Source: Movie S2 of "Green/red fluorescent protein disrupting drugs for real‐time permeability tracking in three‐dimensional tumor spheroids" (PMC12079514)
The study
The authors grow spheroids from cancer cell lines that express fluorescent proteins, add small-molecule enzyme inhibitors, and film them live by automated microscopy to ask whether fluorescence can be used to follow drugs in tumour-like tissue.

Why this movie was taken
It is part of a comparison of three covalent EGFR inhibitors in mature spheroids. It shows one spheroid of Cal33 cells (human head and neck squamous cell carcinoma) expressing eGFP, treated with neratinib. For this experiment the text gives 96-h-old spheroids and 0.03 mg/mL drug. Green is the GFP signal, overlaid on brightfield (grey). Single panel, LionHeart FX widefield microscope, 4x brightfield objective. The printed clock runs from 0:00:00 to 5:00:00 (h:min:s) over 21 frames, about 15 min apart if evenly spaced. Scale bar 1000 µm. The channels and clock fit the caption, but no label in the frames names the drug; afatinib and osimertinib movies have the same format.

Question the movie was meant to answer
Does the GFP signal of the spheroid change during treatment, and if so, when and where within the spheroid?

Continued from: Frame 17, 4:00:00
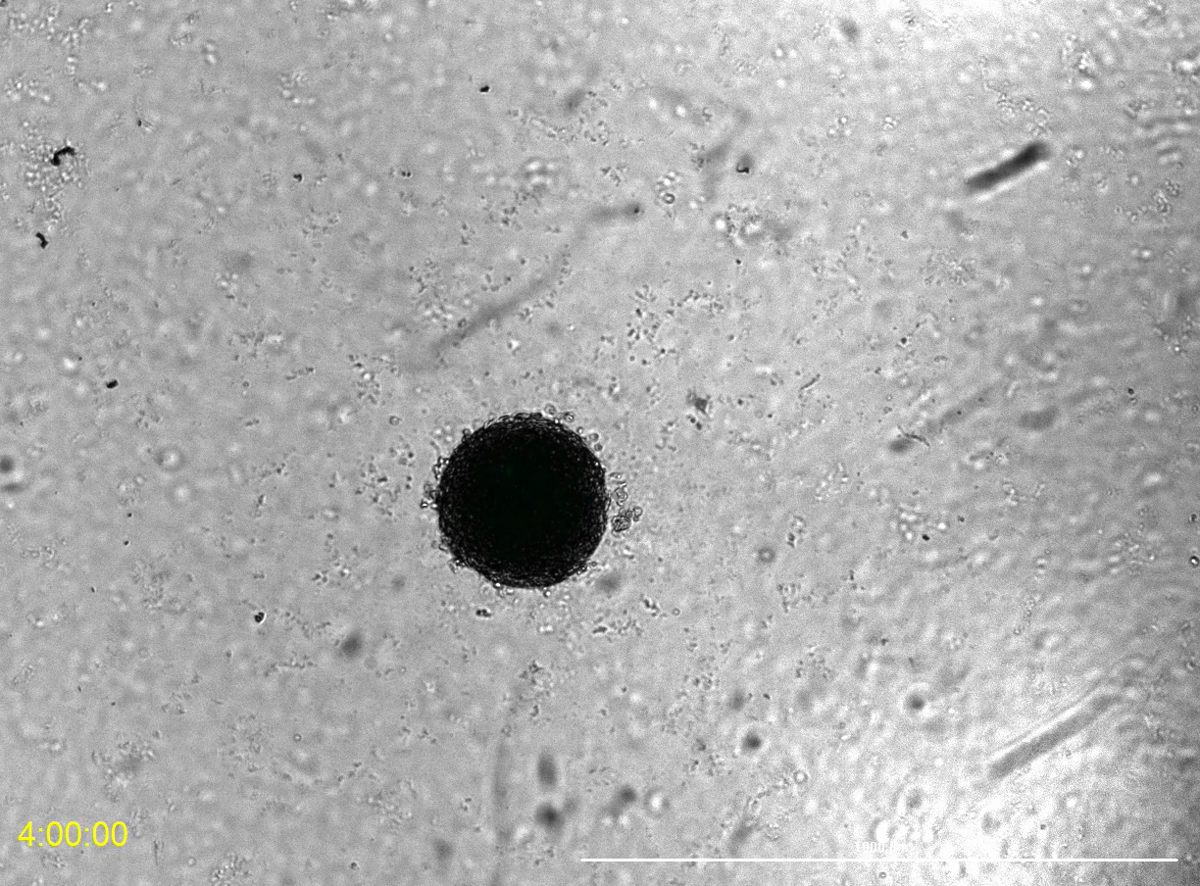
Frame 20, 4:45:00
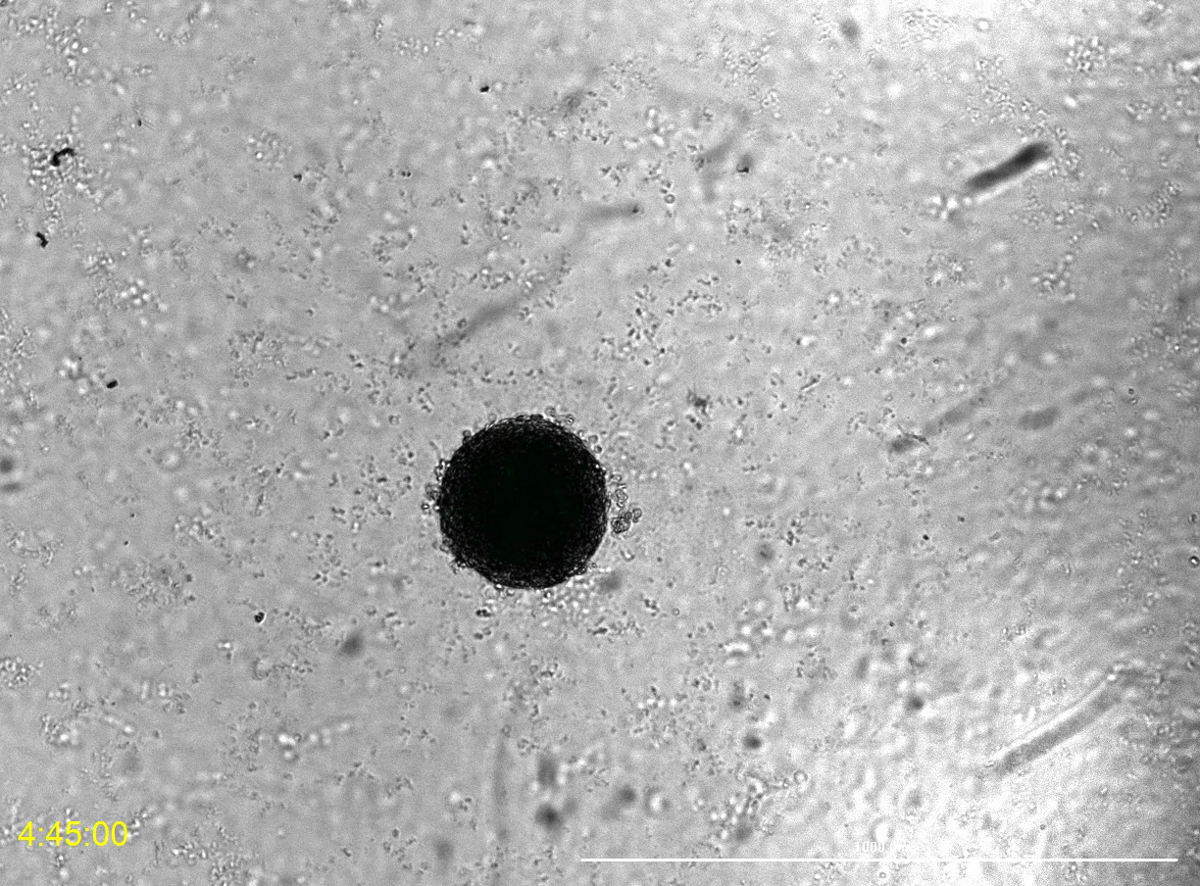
The Cal33 spheroid has reached an end state: its cells show no recovery of eGFP over these 45 minutes. A very faint speck persists at the same place about 60 µm from the centre, so it is probably real rather than flicker, but it is too weak to show that a cell survives; it could be a remnant of one. The ball stays about 290 µm wide, with its granular shell, beaded fringe and clinging cluster little changed. Cells that have lost their signal probably remain bound by junctions and matrix. This stability fits lasting membrane failure, although persistent quenching by retained drug would look the same; a viability dye would separate them.

Particles keep accumulating in the medium. Many sharp ones stay put from frame to frame while blurred, bright clumps appear and shift, as if material is settling from above. Settling precipitate could have formed long before it reached this plane, so its late arrival does not tell us when free drug fell. The intact spheroid still argues against it as the main source, but microbial growth cannot be excluded from brightfield alone.

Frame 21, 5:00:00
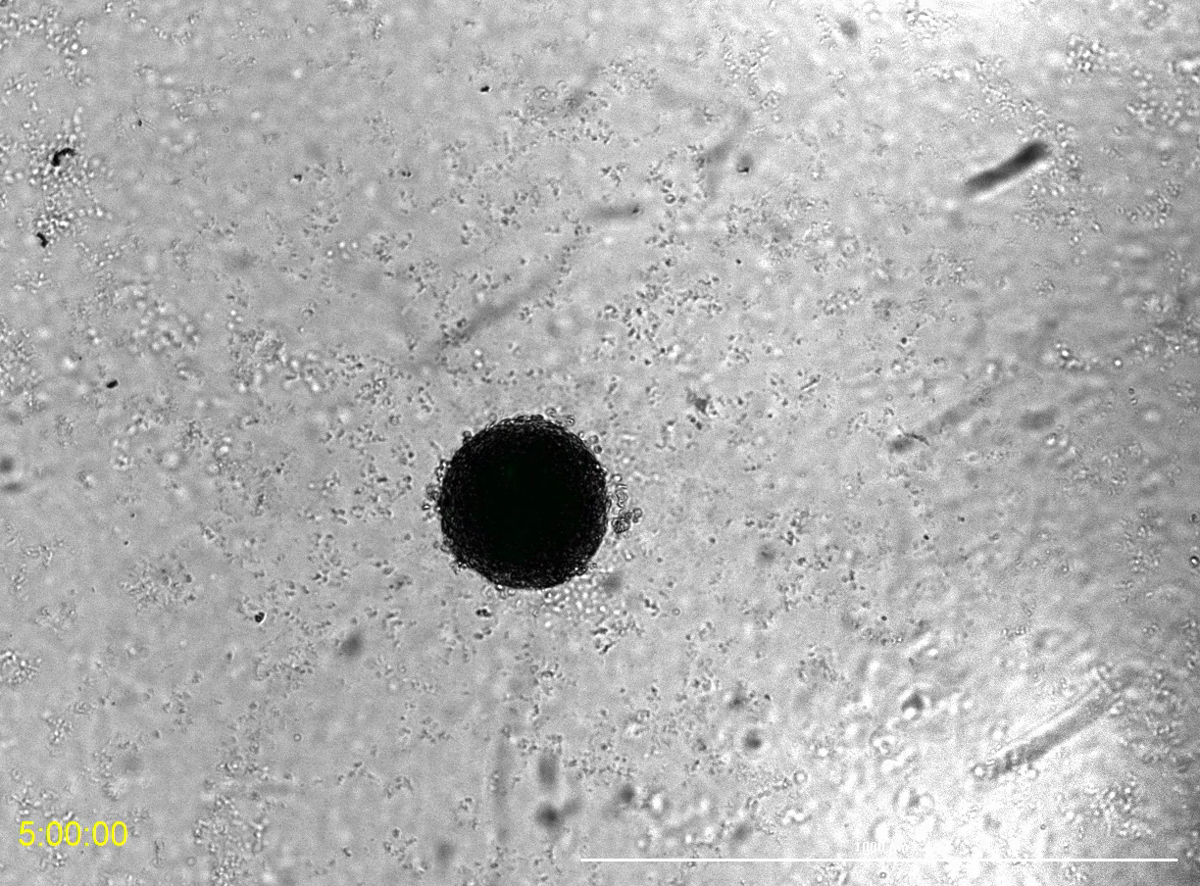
The Cal33 spheroid does not visibly change in this last interval. It stays close to 290 µm wide with its beaded fringe and clinging cluster in place, and the one faint eGFP speck away from its centre is no stronger than before. For at least an hour, then, the cells have neither recovered signal nor come apart, as expected if most are dead but still bound together.

Fresh granular clumps come into focus in the medium, some far from the spheroid, while older debris stays put. This supports material settling from above, probably drug precipitate.

Over the five hours, the ball first widened and looked dimmer with little loss of total eGFP; from about 0:30 eGFP then disappeared from the rim inward, reaching the centre by about 3:15. That front marks where cells lost signal, not directly where neratinib was: drug could have arrived earlier and acted after a delay. Without an untreated spheroid or a viability dye, this movie cannot separate membrane leakage from quenching.

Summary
Cal33 carcinoma cells adhere as a compact ball, so solutes from the medium meet outer cells first. Neratinib covalently blocks EGFR-family kinases, but at this high nominal dose off-target toxicity is plausible. Cytosolic eGFP reports retained, fluorescent protein, not EGFR activity or drug directly.

At 0:00 the cells held strong eGFP throughout. By 0:15 the ball had widened from about 260 to 287 µm and looked dimmer, but its summed eGFP had barely changed. By 0:30 outer cells were losing eGFP while the core was untouched. A dim granular shell then deepened steadily, about 25 µm at 1:00 and 65 µm at 1:45, close to 1 µm per minute. Half the total signal was gone by about 1:30. Only a central remnant persisted at 2:30, and it was nearly gone by 3:15. From 4:00 to 5:00 the cells showed no recovery but stayed packed in a ball about 290 µm wide. This sequence fits inward drug delivery followed by membrane failure and eGFP leakage, though quenching could also contribute.

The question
Yes. The spheroid loses practically all visible eGFP, and the loss proceeds from rim to centre. The rim is darker at 0:30, a distinct dim shell is present by 1:00 and deepens through 1:45, the core remnant is small at 2:30, and almost nothing remains from 3:15 to 4:00. No recovery follows through 5:00. The movie answers whether, when and where clearly for this spheroid. The dimmer look at 0:15 is mostly signal spread over a wider ball, and afatinib and osimertinib spheroids do the same. Two comparisons strengthen the main result: the core holds its brightness to 1:00, so bleaching is not the cause, and in the afatinib and osimertinib movies the main fading occurs at all depths together, so the marked inward front is not simply how a ball looks in widefield. The cause is answered only partly: without an untreated spheroid or viability dye, the movie cannot prove neratinib is responsible or show where it was.

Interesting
First, the spheroid widens twice: within 15 minutes, as in the other two drug wells, and again from about 280 to 290 µm as the dim shell deepens. The first step is probably flattening, settling or imaging. The second may be damaged cells swelling; the afatinib spheroid also widens while it loses eGFP. Confidence is moderate, because focus affects width. Confocal stacks with a membrane-impermeant dye would test this, showing whether dye entry coincides with eGFP loss.

Second, the front keeps a nearly constant speed from about 0:45 to 2:15 rather than slowing with depth, and the last cells fade patchily, some far from the centre. Outer cells may soak up drug before inner ones receive it, with variable cell resistance adding patchiness. The inward order is secure, but the mechanism is a guess. Varying dose and spheroid size, blocking lysosomal trapping and mapping drug by mass spectrometry would test it.

Third, fine specks gather close around the ball from about 0:45, then particles multiply throughout the medium from about 2:45, while the ball neither shrinks markedly nor frays. The early specks may be cell blebs or fragments. The later ones are likeliest precipitating drug, which would lower free dose; the afatinib and osimertinib wells stay clear far from the ball, but confidence is only moderate. Cell-free drug wells, particle chemistry and sterility cultures would distinguish precipitate, debris and microbes.

